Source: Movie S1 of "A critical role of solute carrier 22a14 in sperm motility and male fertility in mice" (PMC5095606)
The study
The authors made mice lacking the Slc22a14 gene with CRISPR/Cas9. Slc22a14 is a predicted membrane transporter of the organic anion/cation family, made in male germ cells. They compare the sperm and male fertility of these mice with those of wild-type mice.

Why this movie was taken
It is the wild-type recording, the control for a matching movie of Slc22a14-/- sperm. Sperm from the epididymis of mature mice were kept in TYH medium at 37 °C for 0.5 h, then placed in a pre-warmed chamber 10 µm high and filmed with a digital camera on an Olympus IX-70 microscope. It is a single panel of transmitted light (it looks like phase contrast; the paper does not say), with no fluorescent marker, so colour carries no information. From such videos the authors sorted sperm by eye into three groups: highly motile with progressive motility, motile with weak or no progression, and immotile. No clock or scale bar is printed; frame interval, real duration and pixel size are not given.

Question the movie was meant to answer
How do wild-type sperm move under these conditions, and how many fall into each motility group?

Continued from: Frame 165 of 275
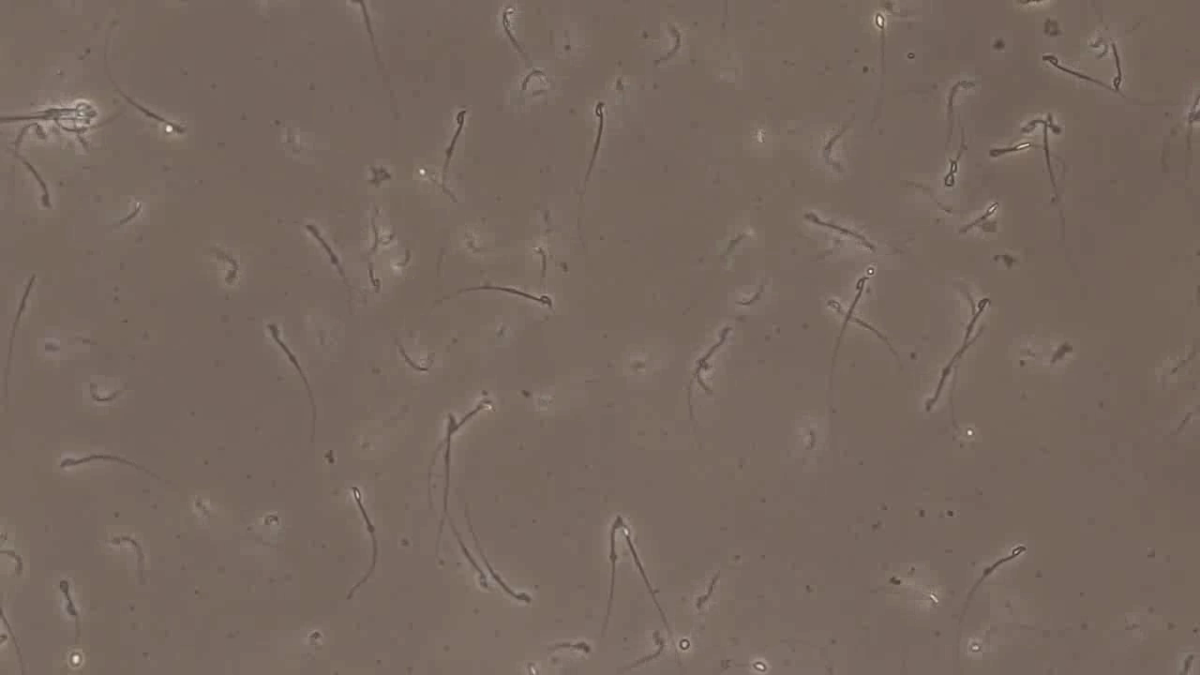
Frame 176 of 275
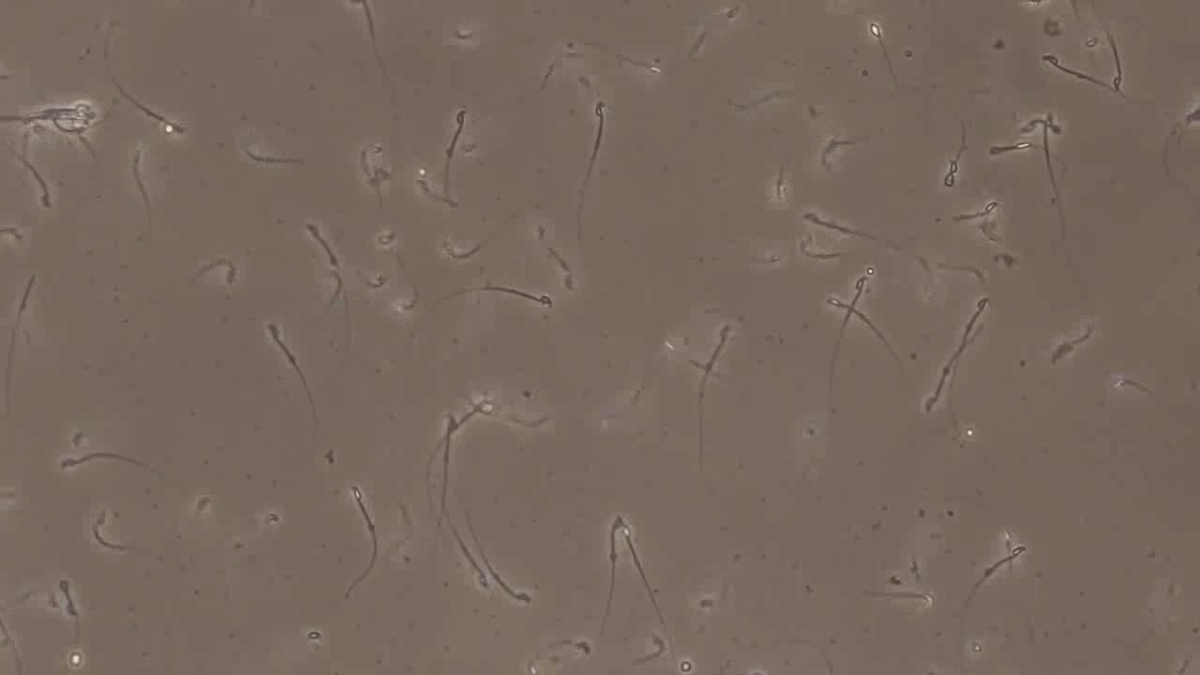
The active wild-type sperm still separate into tethered or hovering cells and passers-by. Beside the curved adherent sperm's head, a motile cell pauses next to a small dark particle and keeps its own head at nearly one spot for most of the interval, while its tail goes from foreshortened to a wide arc, back, and then extended. Its dynein is bending the axoneme, so a head attachment or weak net thrust is likelier than a stopped motor. The bright-headed cell nearby also stays local, changing from needle-straight to curved.

The upright adherent cell near the centre is nearly bare, then gains a cross-arm, and later has separate bent arms at its head and midpiece. This suggests two swimmers at once, favouring several visitors over one restless cell. At the next upright adherent sperm, a crossing arm at the head soon leaves.

The straight sperm at the edge slips slightly further tail-first, but its tail also swings to a new angle. Flow could turn it, though a weak beat is now possible.

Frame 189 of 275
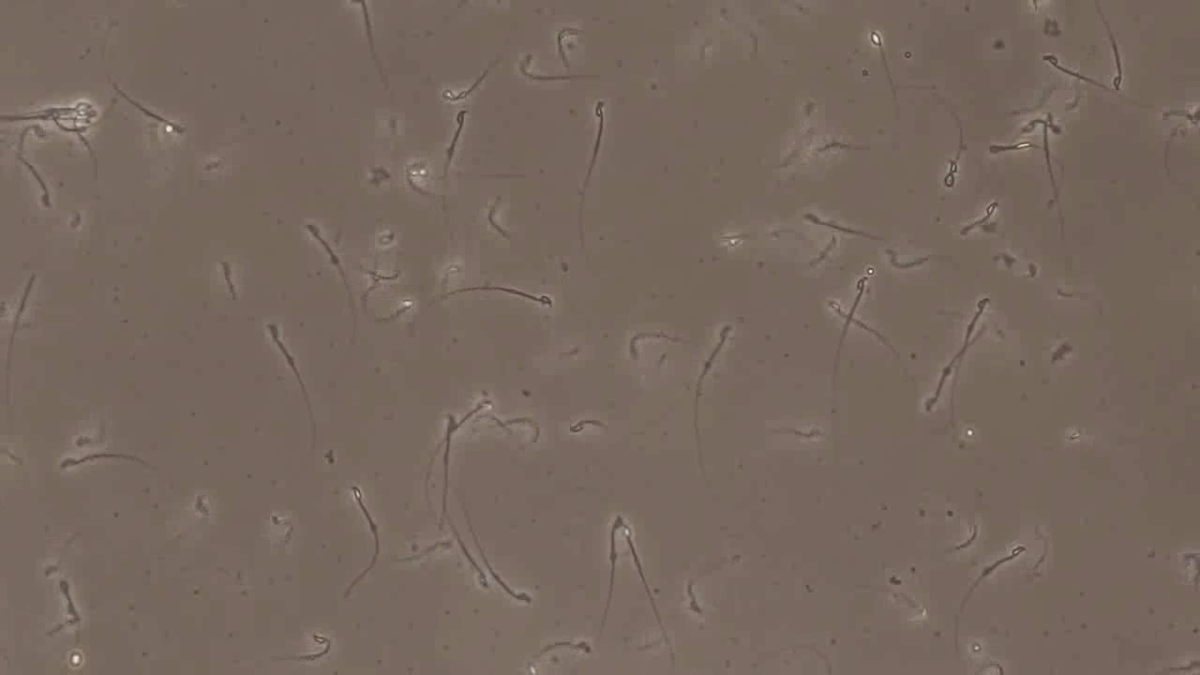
Wild-type swimmers still sort into crossers, hoverers and slow advancers, and one now converts its beat into steady gain. At the head of the oblique adherent sperm, a bright-headed cell first reshapes in contact, then pulls away headfirst. It covers well under a sperm length, roughly across the flow, so its dynein-driven beat probably produces directed but weak thrust.

Beside the upright adherent cell near the centre, two motile bodies, probably two sperm, stay within a small area. They appear as loops, compact spots, then curved tails, one of which touches the adherent cell's midpiece, before that cell is bare again. They are probably rolling with little net travel.

The motile cell that had paused beside the dark particle leaves headfirst past the curved adherent sperm's head and is gone by the end, leaving the particle bare. Its hold was therefore brief and reversible. The straight sperm at the edge keeps slipping tail-first, as flow would carry it.

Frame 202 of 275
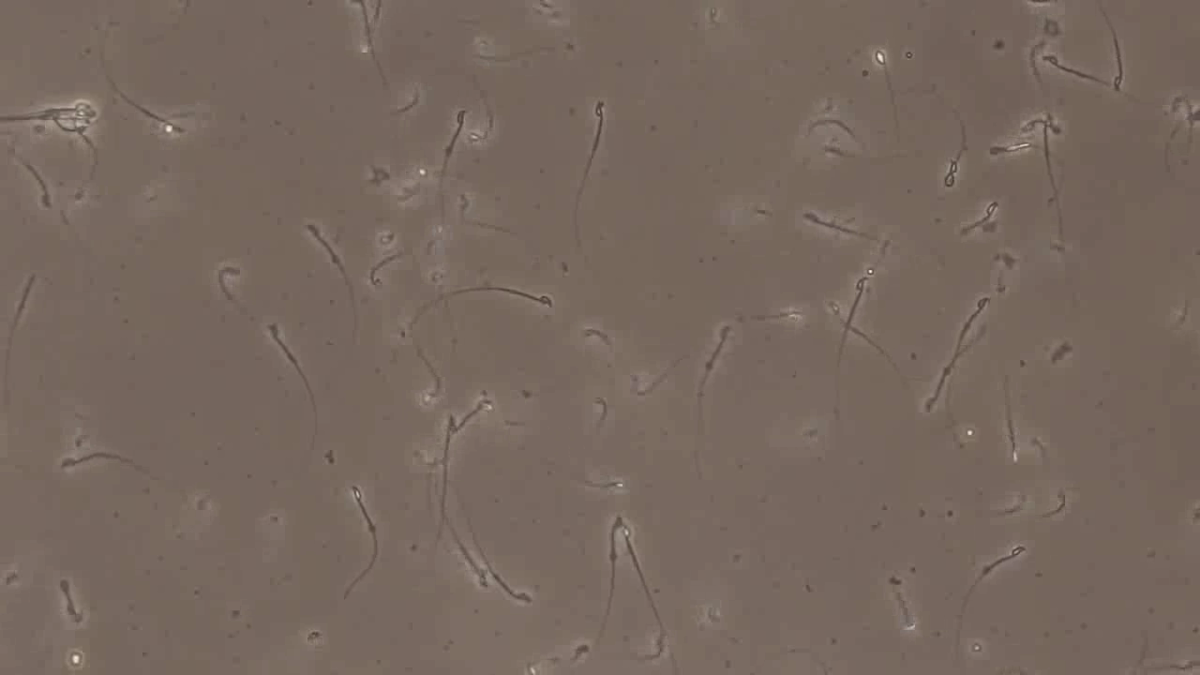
The slow advancer of the last note is probably still propelling itself, but along a curve. After leaving the oblique adherent sperm, its bright head moves in small steps and ends pointing almost the opposite way. It gains less than a sperm length, but several times more than the straight sperm still slipping tail-first with the flow, so drift alone cannot explain it. A tail that bends more strongly to one side would turn a cell like this; in other work, calcium raises such asymmetry, but its cause here is unknown.

Other axonemes are active with little gain. Beside the head of one adherent sperm, a motile cell stays local throughout, ending hooked with a drawn-out tail. Beside the upright adherent cell, another lingers for the second half, passing from hooked to straight and bright-headed to curved. Its tail crosses that cell's midpiece, then clears it, so this contact is brief. Rolling with weak net thrust fits both, and a loose hold remains possible. Most adherent sperm keep their places.

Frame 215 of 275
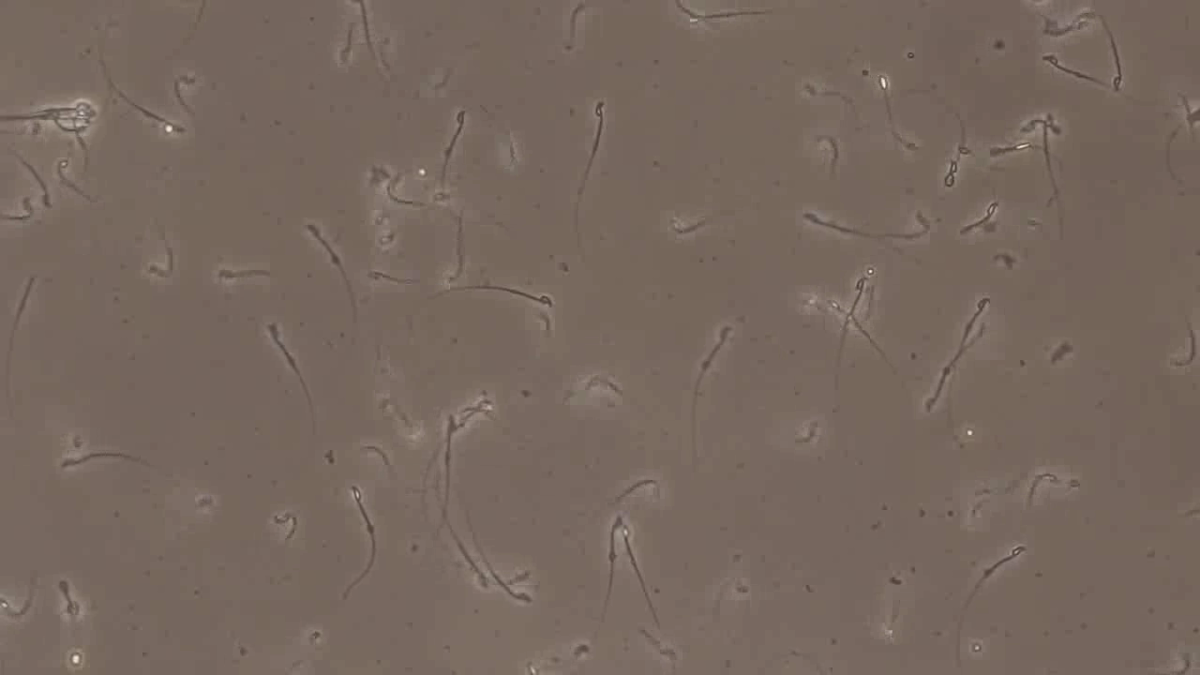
The active sperm are mixed: some keep their axonemes working almost on the spot while others turn over around them. The clearest hoverer sits beside the tail of the curved adherent sperm. Its head appears to stay within a small area throughout while the cell goes from blurred to curved, to needle-straight with a bright head, and back to curved. These turns again fit rolling, so a loose hold by glass or neighbour, or weak net thrust, is likelier than firm gluing. Just beyond, what is probably a second cell also stays local, its tail alternating between hooked and straight. Several hoverers so close together hint at a sticky patch or crowding, but that is a guess.

At the crossed pair, new arms and loops appear on both sides, so more than one swimmer is visiting. The head-to-head pair meets successive passers-by. The straight sperm at the edge keeps slipping tail-first in even steps, as passive drift predicts. Its tail now curves, from a weak beat or another cell at its tip.

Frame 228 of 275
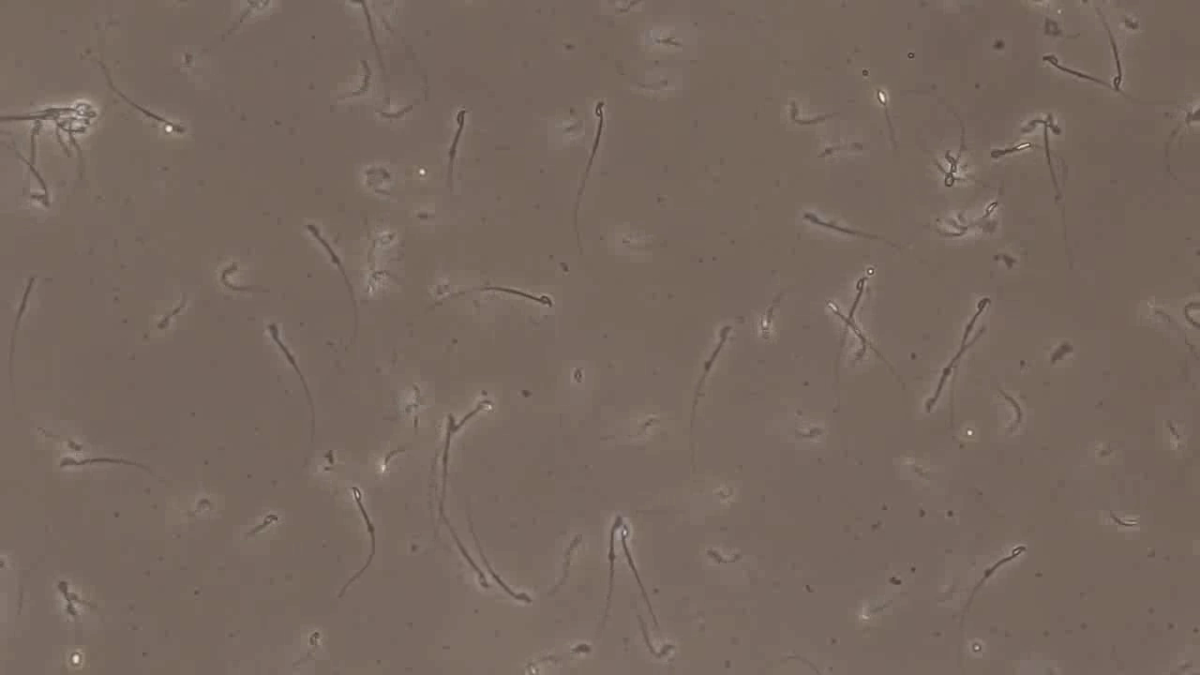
The motile sperm near the curved adherent cell stay clustered, and their axonemes keep working without carrying them away. The head at that cell's tail end stays almost fixed while its own tail goes from a long upright rod to a foreshortened blur. Its neighbour alternates between straight and hooked on the spot, and a looped profile above also stays local. Several cells held together for two intervals fit a sticky patch or mutual contact better than weak beating alone, though this remains a guess.

Just below, a bright-headed sperm behaves differently. It first holds its place near the branched group while changing shape, then reorients and moves away in small steps, bright head leading and tail trailing. Its thrust is probably weak but directed, so hovering can be a phase rather than a fixed class, and sorting by eye depends on how long a cell is watched.

The short oblique sperm below the crowded group is itself a tethered beater: its tail swings about a fixed head. Extra arms appear beside it early and remain, from one lingering swimmer or several. The branched group, by contrast, quickly loses its extra loop.

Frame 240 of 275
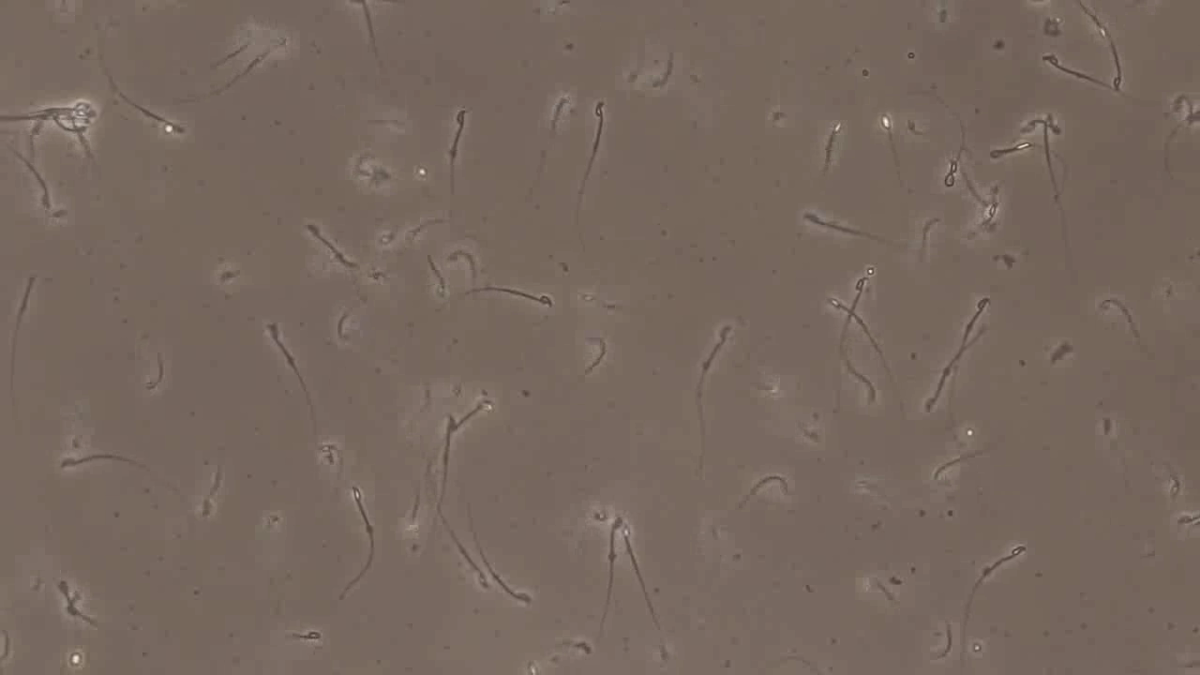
The clustered sperm by the curved adherent cell's tail still have working axonemes but are not leaving. One head keeps almost the same spot at that tail's end, while the cell changes from a foreshortened blur to a straight rod. For the latter half, a hooked neighbour also stays beside it. Persistence over a third interval fits head attachment to glass or to the neighbouring tail, although crowding remains possible.

In the open medium nearby, what is probably one sperm shifts only slightly while appearing compact, hooked, then curved, as a rolling cell with little net thrust would. Another reshapes beside the head-to-head pair and ends touching its heads.

The bright-headed advancer from the last note probably hesitates, then moves headfirst alongside the branched group's tails, gaining roughly 0.4 of a sperm length. The straight sperm near the edge slips tail-first only a little over a third as far, so flow can explain part of the gain but not most of it. Most adherent cells hold their places while faster swimmers turn over.

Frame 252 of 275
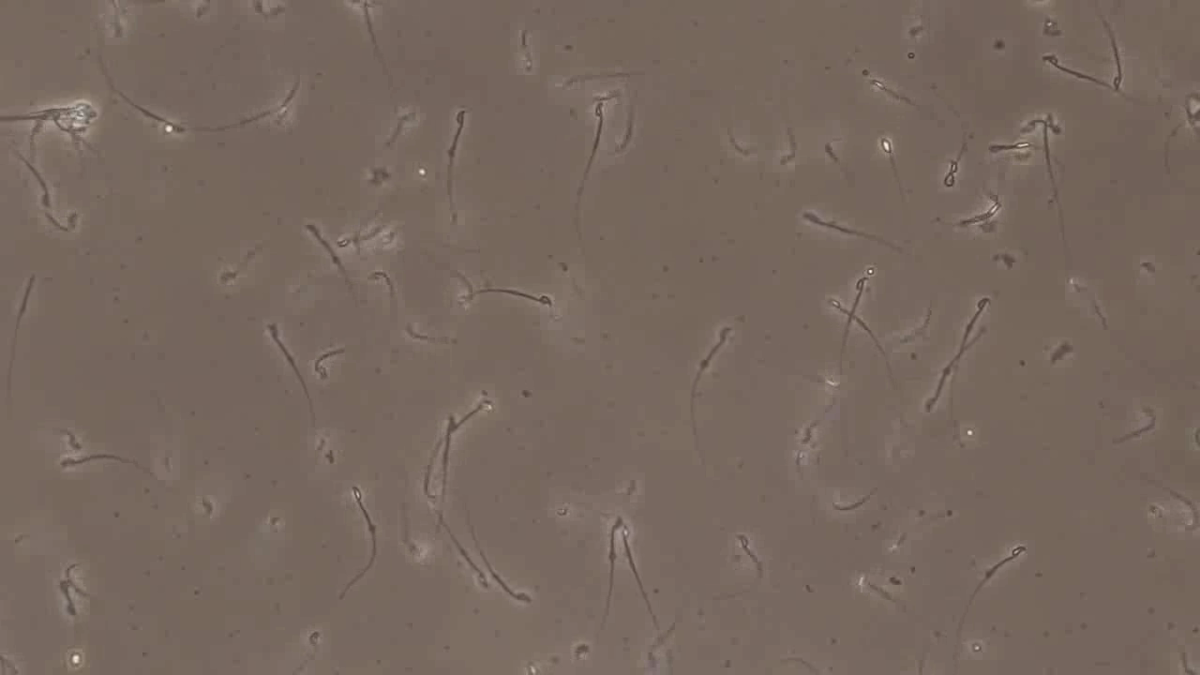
What looks like two motile sperm joined at their heads turns as it passes the bright-headed oblique adherent cell. From the joint, one long tail trails toward the adherent head while a second flexes from side to side, so at least one axoneme is beating. The joint moves about three times as far as the straight, bright-headed sperm slips, whereas the trailing tip slides past the adherent head at close to drift pace, until the two make one long arc. The pair is therefore probably rotated by its own beat, with no need for an anchor there. In other work, mouse sperm also tether to one another in duos and trios (PMC4354980).

Around the curved adherent cell, the sperm at its tail end holds on through a fourth interval, changing from rod to blur to curve, which supports tethering. A visitor at that cell's head reshapes through most of the interval but is gone by the end. Near the oblique adherent sperm to one side, a hooked cell beats almost on the spot and another edges only slightly away.

The slow advancer beside the branched group now mostly hovers, so weak progression remains intermittent. Faster swimmers turn over elsewhere.

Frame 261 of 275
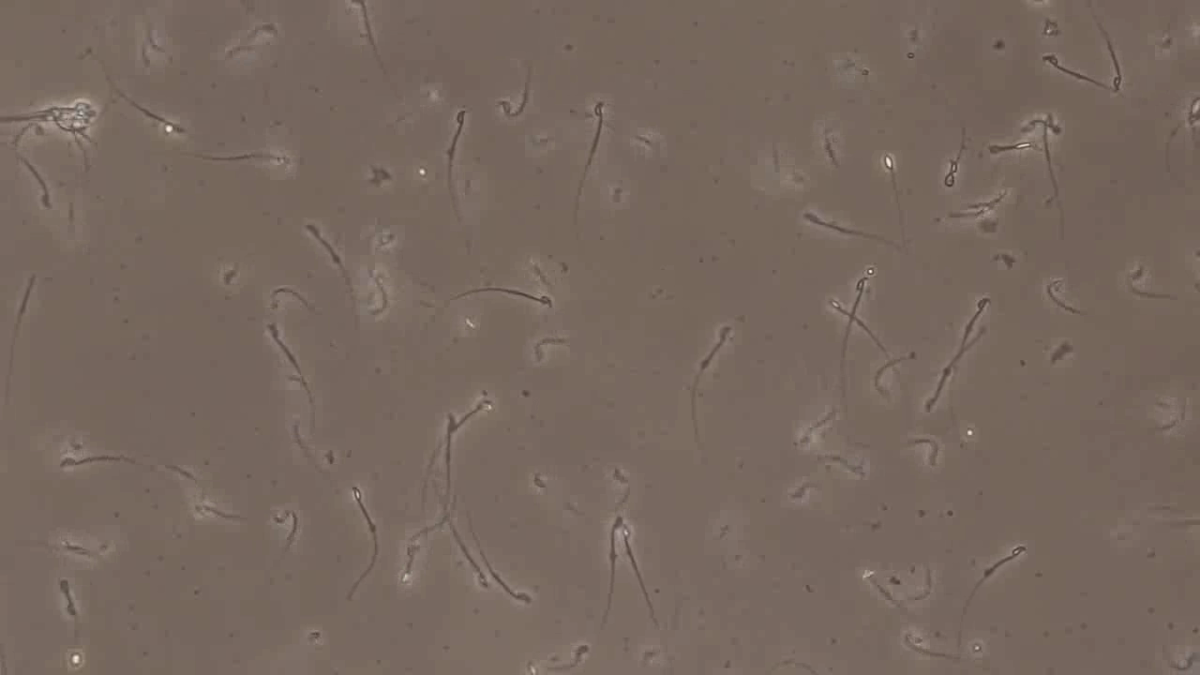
The joined pair beside the bright-headed oblique adherent cell keeps turning. Its front moves in fairly even steps with the second tail still flexing, and the trailing tail, briefly in line with the adherent head as one arc, now ends visibly clear of it, so the two had probably only overlapped. The bright-headed straight sperm slips tail-first about half as far, so dynein-driven beating probably still contributes.

Beside another oblique adherent cell, a hooked sperm straightens, then regains nearly the same hook in the same place before turning S-shaped. Its axoneme is cycling without travel, as in a loose hold. At the upright adherent cell near the centre, a visitor loops and crosses for most of the interval, then is gone.

The curved adherent cell meets short-lived arms at its head. The sperm long held at its tail end is probably coming loose: its head slides away beneath that tail, bright and straight at moments, so even a hold that lasted for dozens of frames was reversible. The slow advancer near the branched group hovers, then edges headfirst.

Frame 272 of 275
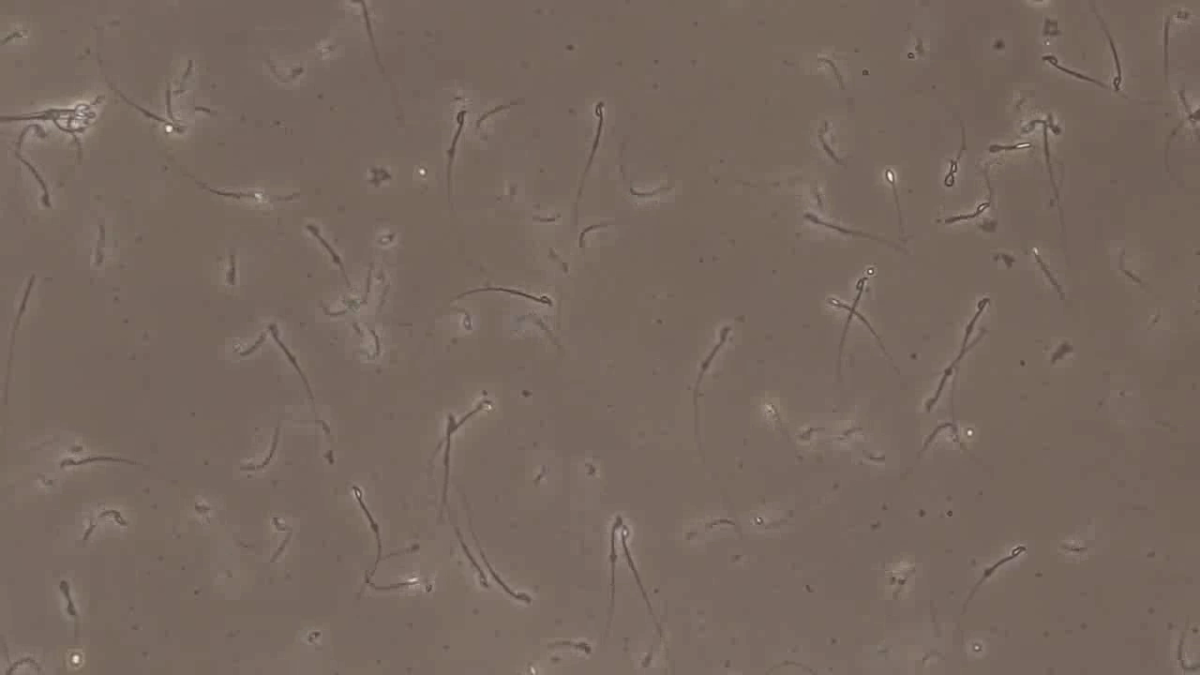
The slow advancer beside the branched group swims out and back. Its bright head leaves that group's tail, reaches the tail end of the neighbouring adherent sperm, swings sharply round there and returns headfirst, its own tail still lying across the neighbour. Each leg is about a third of a sperm length, far more than the straight, bright-headed sperm slips in the same time, so dynein-driven thrust is directed from moment to moment. Yet the head ends close to where it began, so the net gain is almost nothing.

On that neighbour's other side, another sperm works without travelling, its head at the spot it has held since the first frames while its tail alternates between drawn-out and foreshortened, as a loosely tethered, rolling cell would look. The joined pair by the bright-headed oblique cell keeps moving sideways more than the flow would carry it.

Visitors clear the crossed pair, and swimmers still turn over elsewhere while most adherent cells hold still. To the end, this wild-type sample mixes progressive, weakly progressive and immotile sperm, though brief tracks blur the first two groups and do not allow a reliable count.

